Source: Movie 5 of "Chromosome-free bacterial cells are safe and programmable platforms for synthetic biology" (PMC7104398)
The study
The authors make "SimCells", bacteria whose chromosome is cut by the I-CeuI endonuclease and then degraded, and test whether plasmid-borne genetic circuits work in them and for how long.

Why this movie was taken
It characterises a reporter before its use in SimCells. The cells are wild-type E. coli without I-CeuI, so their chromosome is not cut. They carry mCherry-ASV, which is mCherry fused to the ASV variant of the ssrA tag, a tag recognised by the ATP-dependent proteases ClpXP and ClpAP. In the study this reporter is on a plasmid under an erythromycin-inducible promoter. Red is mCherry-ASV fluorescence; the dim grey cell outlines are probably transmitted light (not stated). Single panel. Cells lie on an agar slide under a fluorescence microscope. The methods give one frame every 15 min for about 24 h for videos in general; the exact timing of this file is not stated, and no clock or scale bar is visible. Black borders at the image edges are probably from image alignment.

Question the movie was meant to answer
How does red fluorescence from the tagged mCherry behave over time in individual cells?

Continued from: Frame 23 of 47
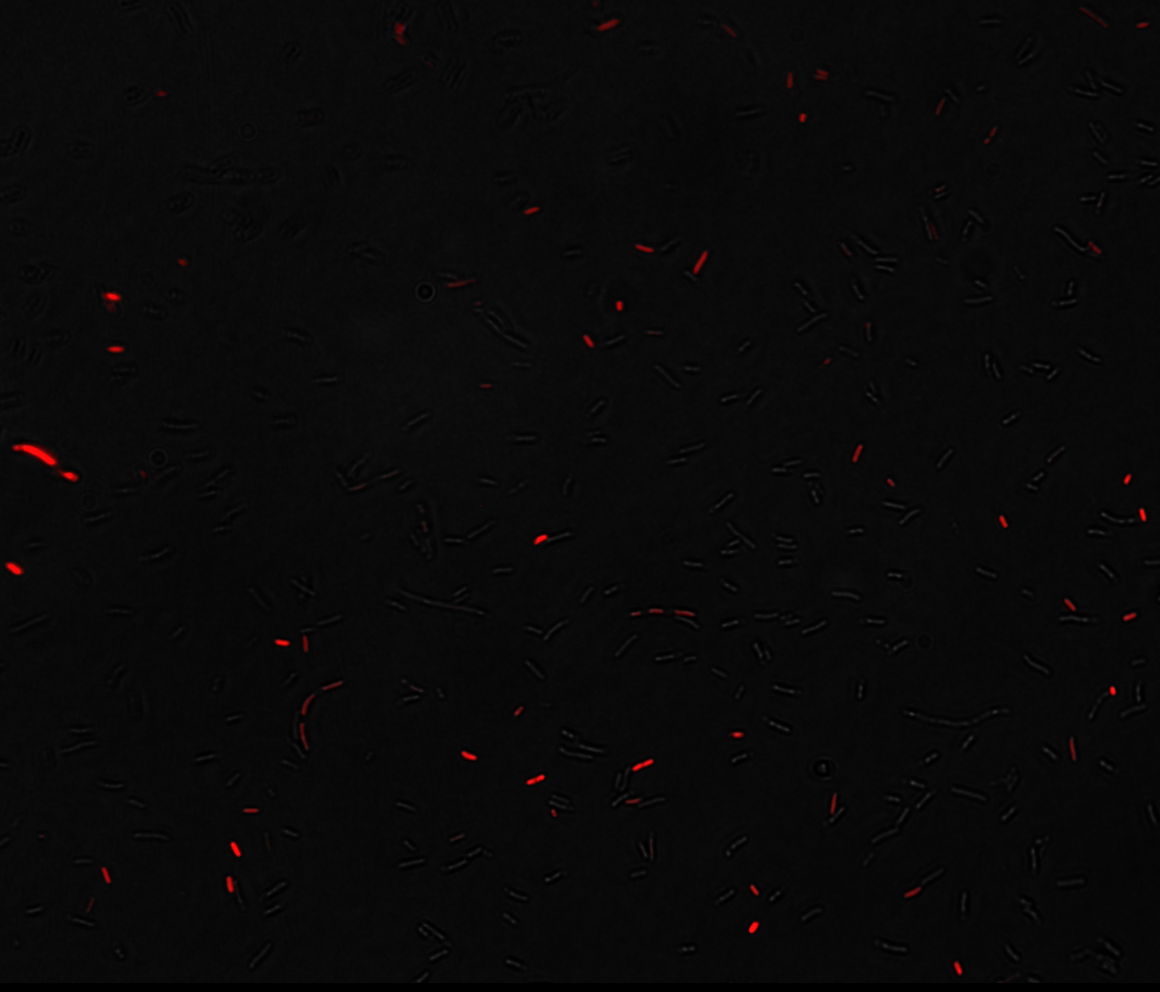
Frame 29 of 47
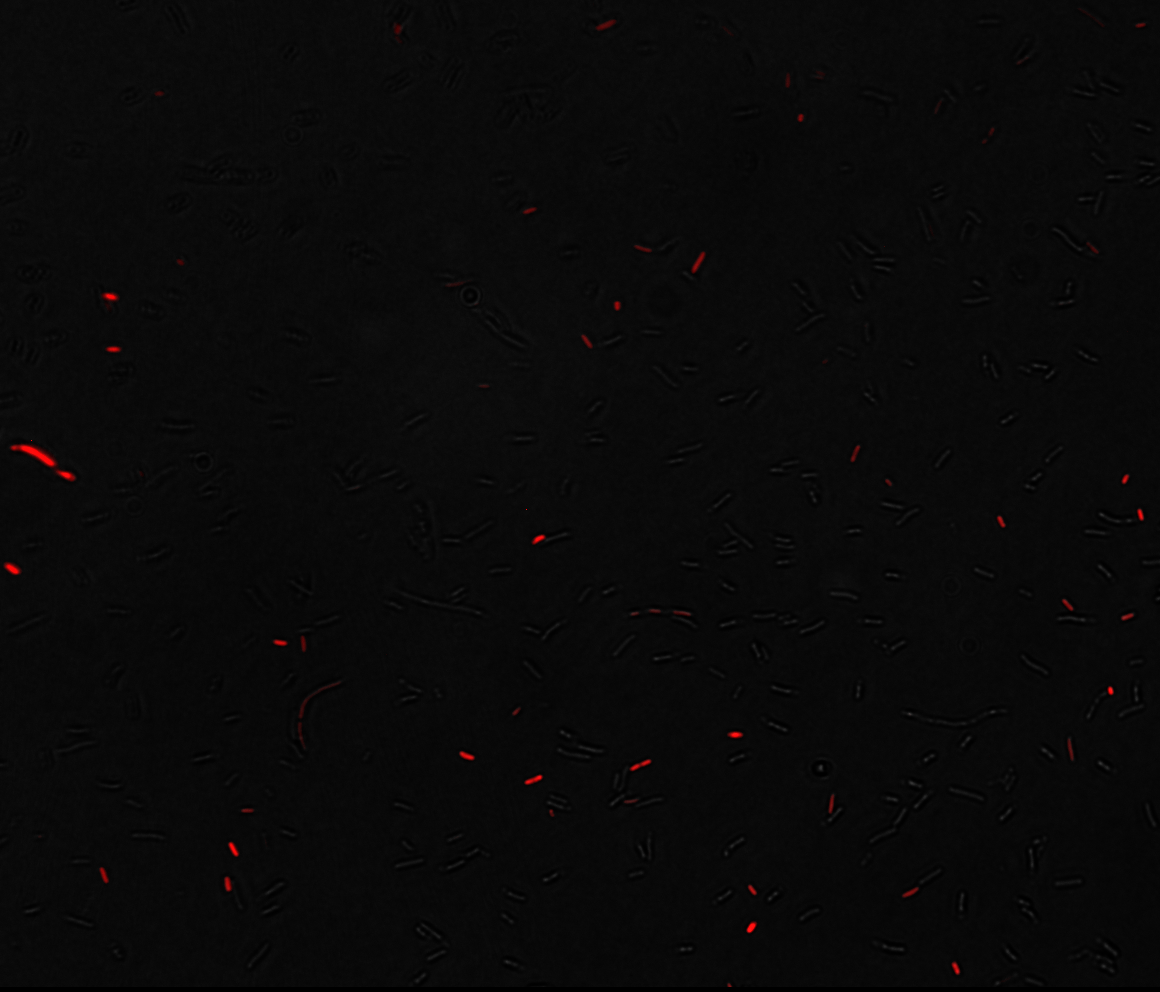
Most cells change little in real mCherry-ASV here, despite looking dimmer together. Through frame 27 moderately fluorescent cells lose only about a twentieth of their signal. At frame 28 almost every unsaturated cell then drops by the same absolute amount, bright or faint, which pushes faint cells to background. Proteolysis or bleaching would remove a similar fraction from each cell, so this step most probably comes from the image's black level and not from the bacteria. The fading of the curved chain and the upper rods is therefore mostly not evidence for ClpXP/ClpAP digestion.

One rod in the lower middle goes the other way, becoming steadily brighter through frame 28 and staying so. Its total signal rises too, so renewed expression or chromophore maturation probably adds protein, although its fluorescent body stays short inside a longer outline, which concentrates what is there.

The curved chain starts to lose its dark gaps, the upper one closing by frame 29 while the lower remains, as would happen if withdrawn cytoplasm were spreading back. Some of the brightest rods leave saturation, so they too are beginning a slow decline. With no clear elongation or division, dilution by growth still explains little.

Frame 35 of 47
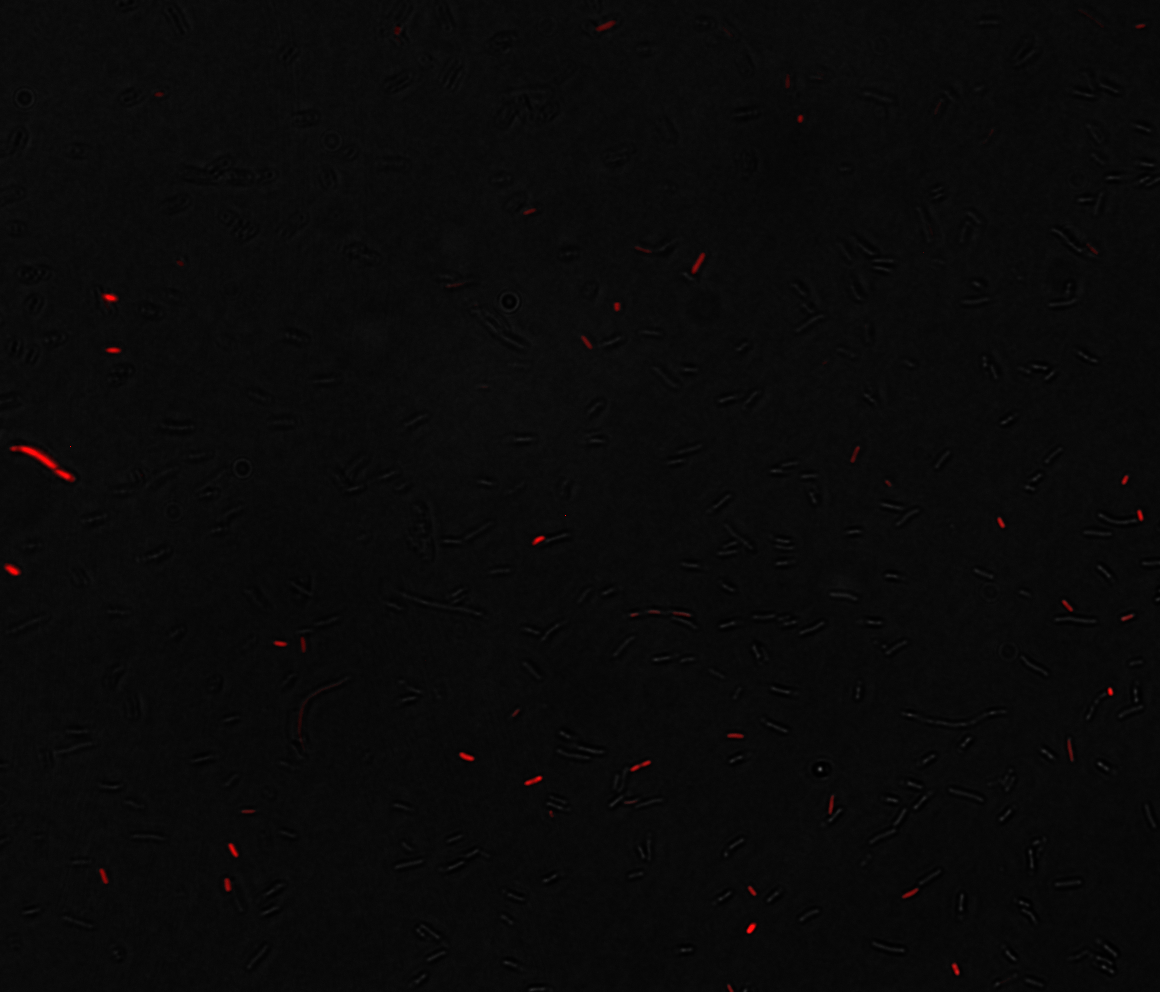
Fluorescent cells now decline slowly and together, the bright ones included. From frame 28 to 35 moderately bright cells typically lose about a sixth of their mCherry-ASV signal, and some of the brightest rods become visibly weaker. If frames are 15 min apart this is 1.75 hours, in which a pool with a 96 min half-life and no resupply would lose more than half. Net turnover is therefore slow, and ClpXP/ClpAP digestion, bleaching, slow leakage or a drift of focus, which is softening the cell outlines, could each contribute. The weakest cells now sit close to background.

One bright rod in the lower middle behaves differently. Between frames 29 and 30 its short fluorescent body lengthens by about half and its brightness nearly halves, then it holds through frame 35. The cytoplasm probably expanded back along the cell, which dilutes mCherry without destroying it; the total signal also falls, so some protein may have leaked during the expansion.

The curved chain likewise becomes one continuous fluorescent body by frame 31 as it fades, while the long chain weakens but keeps its segments. No cell clearly gains signal, grows or divides.

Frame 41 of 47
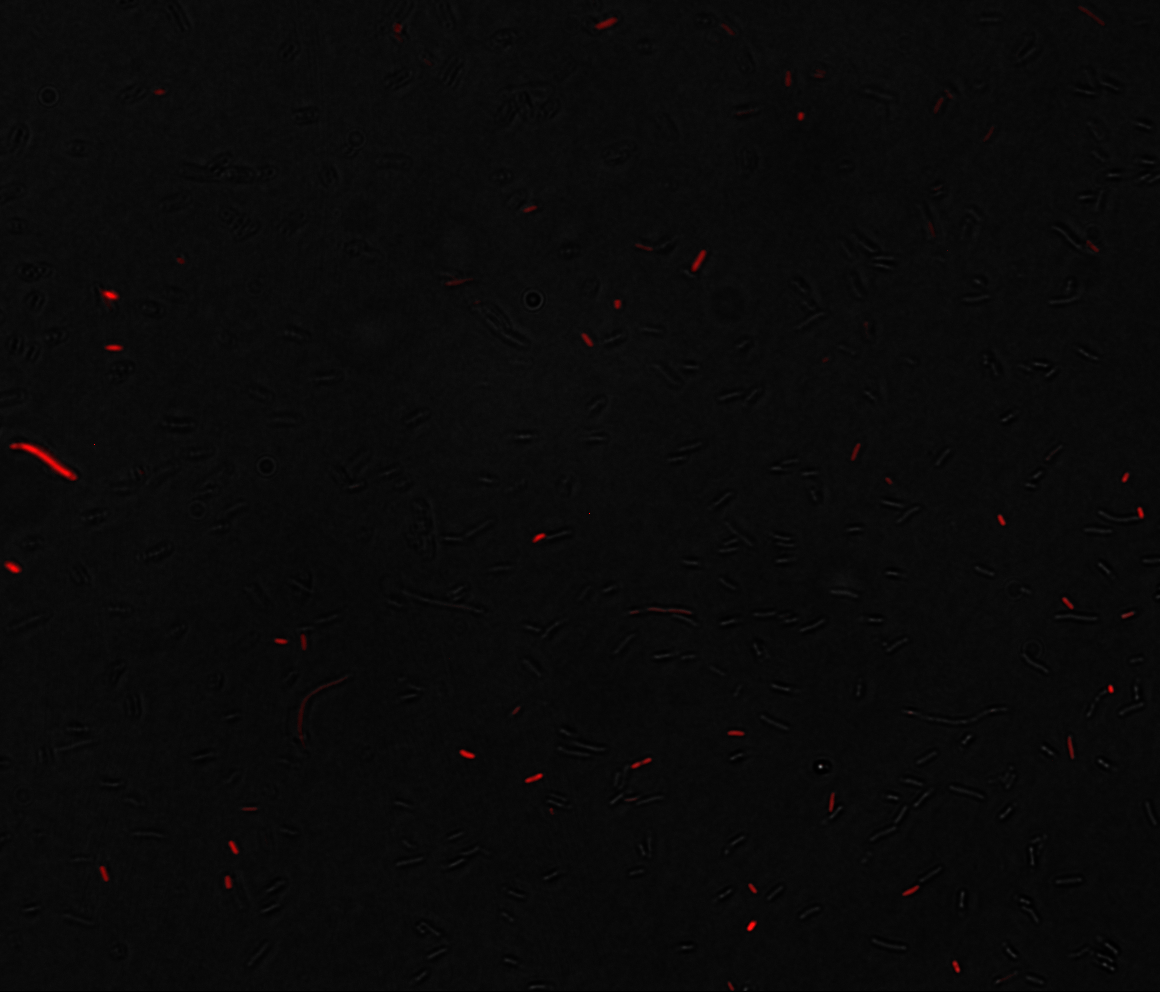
The cells do not regain mCherry-ASV here, although the dim ones seem to reverse their decline in unison. At frame 40 nearly every unsaturated cell rises by about the same absolute amount, bright or faint, undoing the uniform drop seen at frame 28, and slips back slightly at frame 41. The curved chain and several rods along the top and upper right reappear with it. Synthesis and maturation would raise fluorescence gradually and at different times in unrelated cells, so this is most probably a change in the image's black level. It shows that some cells that seemed empty still held a little mCherry-ASV.

The bright left-hand filament loses its dark gap between frames 35 and 36, and at frame 41 the long lower chain's gaps begin to fill, as the curved chain's did earlier. Cytoplasm spreading back into spaces it had left explains this better than septa, which would not disappear, although softer focus may exaggerate it.

Bright rods persist without clear growth or division while weakening slowly, consistent with slow net turnover.

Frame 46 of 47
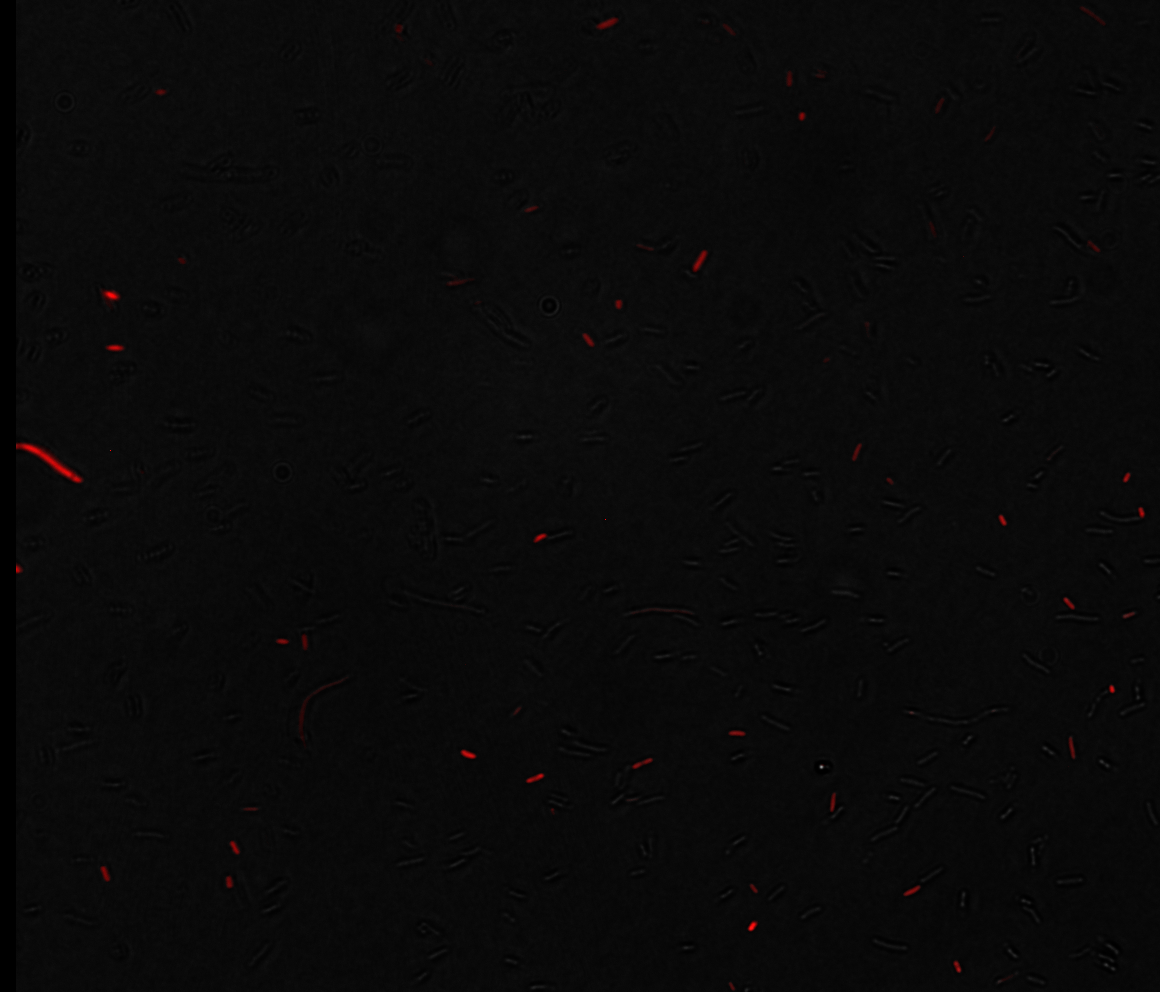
MCherry-ASV turnover is now slow in most cells: moderately bright ones lose about a tenth of their signal over these five frames, a shared drift that bleaching, focus or slow proteolysis could all produce. A few cells fall faster. One short rod near the lower edge drops from frame 41 to 44 to a little over half its brightness and then holds, while its brighter neighbour barely changes, and a faint rod in the lower-middle cluster approaches background. A partial leak or proteolysis outpacing synthesis could explain these. The bright rod at the left edge is being cropped by image alignment, not losing protein.

The long lower chain loses almost half its displayed signal as its last gaps fill, so mCherry is now spread thinly along it; expansion of the cytoplasm accounts for part of the dimming. The curved chain and dim upper rods stay near the level they reached at frame 40, which fits a lasting imaging change better than a burst of expression.

If frames are 15 min apart, the brightest cells have kept signal for about 11 hours without visible growth or division. A 96 min lifetime would require resupply or impaired proteolysis, although saturation masked early decline. How long fluorescence persists differs strongly between cells, but fluorescence alone cannot report degradation rate.

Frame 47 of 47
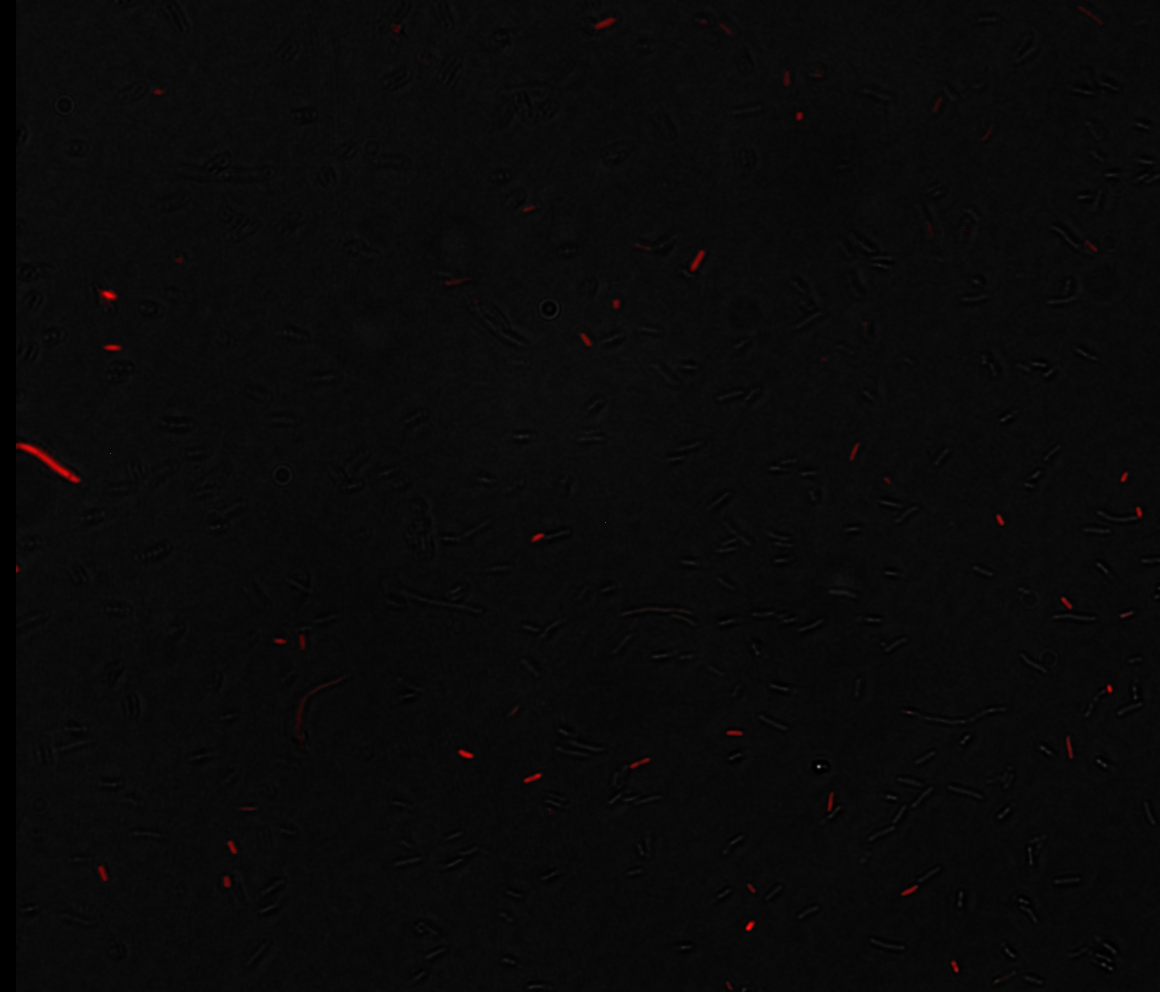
The cells keep essentially the same mCherry-ASV pattern over this last interval: bright rods and the left-hand filament hold, the curved chain stays faint, the long chain dims a little further, and dark neighbours remain dark, with no visible growth or division. Over one frame most net losses are too small to see, which does not show that synthesis and ClpXP/ClpAP proteolysis have stopped.

Across the movie, individual cells followed different courses: many gained signal early, some lost it within one to three frames, the rest faded slowly, and more than half of those fluorescent at the start are still visible. Abrupt losses probably reflect leakage, since outlines paled with them, and slow ones may reflect proteolysis, bleaching or focus; none of these was tested. Separating slow degradation from continued resupply would require blocking translation and comparing untagged mCherry at unsaturated exposure.

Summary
Each E. coli cell's mCherry-ASV level reflects synthesis and maturation against ATP-dependent ClpXP/ClpAP proteolysis, leakage, bleaching and growth dilution. Times assume 15 min per frame (47 frames, 11.5 h); a 24 h span would roughly double them.

The population starts uneven, with a few bright rods among mostly dark cells. Gain leads at first: by frame 17 (4 h) 36 of 84 measurable, unsaturated cells have brightened more than 1.5-fold, including the curved and long chains, probably by continuing synthesis or maturation, while 30 have lost over half. From frame 3 to about frame 23 (5.5 h), single cells empty at their own times, often within one to three frames, leaving outlines. A slow shared decline follows, about a sixth of the signal from frame 28 to 35 (1.75 h). Two uniform steps, down at frame 28 and up at frame 40, shift faint and bright cells by about the same absolute amount and are most probably display changes. Of 79 cells visible at frame 1, 46 are still visible at frame 47. Because cells show no clear growth or division, dilution by growth contributes little.

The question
The movie answers partly. Red fluorescence does not follow one common course. Many cells gain it early (frames 1 to 17), some hold and then lose it abruptly (2 to 3, 6 to 8, 12 to 13, 19 to 20), and many persist with slow decline after about frame 23. The caption gives a half-life of about 96 min, but neither group simply shows it: abrupt losses are faster and the later decline is slower. Net fluorescence is not degradation rate: synthesis is not blocked, no untagged mCherry is compared, the brightest cells are saturated for much of the movie, and focus drifts. The contribution of the ASV tag therefore remains unresolved.

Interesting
Cells with intact chromosomes barely grow. They may be starved, stressed by inducer or illumination, or dead. I am fairly sure of the absence of clear growth, but not of its cause. Early gains in mCherry suggest that many could still make or mature protein. Fresh medium, less light, omitting erythromycin and a viability stain would separate these.

Single cells lose mCherry suddenly, sometimes keeping a remnant, while neighbours hold. In 22 such cells the transmitted-light contrast fell by a median of 17%, against 2% in cells that stayed fluorescent, so dense cytoplasm probably leaked out through a failed envelope. I am fairly confident; a membrane-impermeant DNA dye should enter at the moment of loss, and a protease-resistant fluorescent protein should vanish too.

Gaps between fluorescent segments open and close. The long chain's gaps fill at frame 11 with its total signal nearly unchanged, return at frame 12 and fill again from frame 41; the curved chain joins up by frame 31, the left-hand filament at frame 36, and one rod's fluorescent body lengthens by about half as it dims (29 to 30). Cytoplasm that had withdrawn from the wall, as in plasmolysis, then re-expanded would explain this better than septa. My confidence is moderate, because focus also softens late. It means peak brightness can fall by dilution within the cell, without degradation. A membrane dye with z-stacks, and a deliberate change of osmolarity on the agar, would test it.

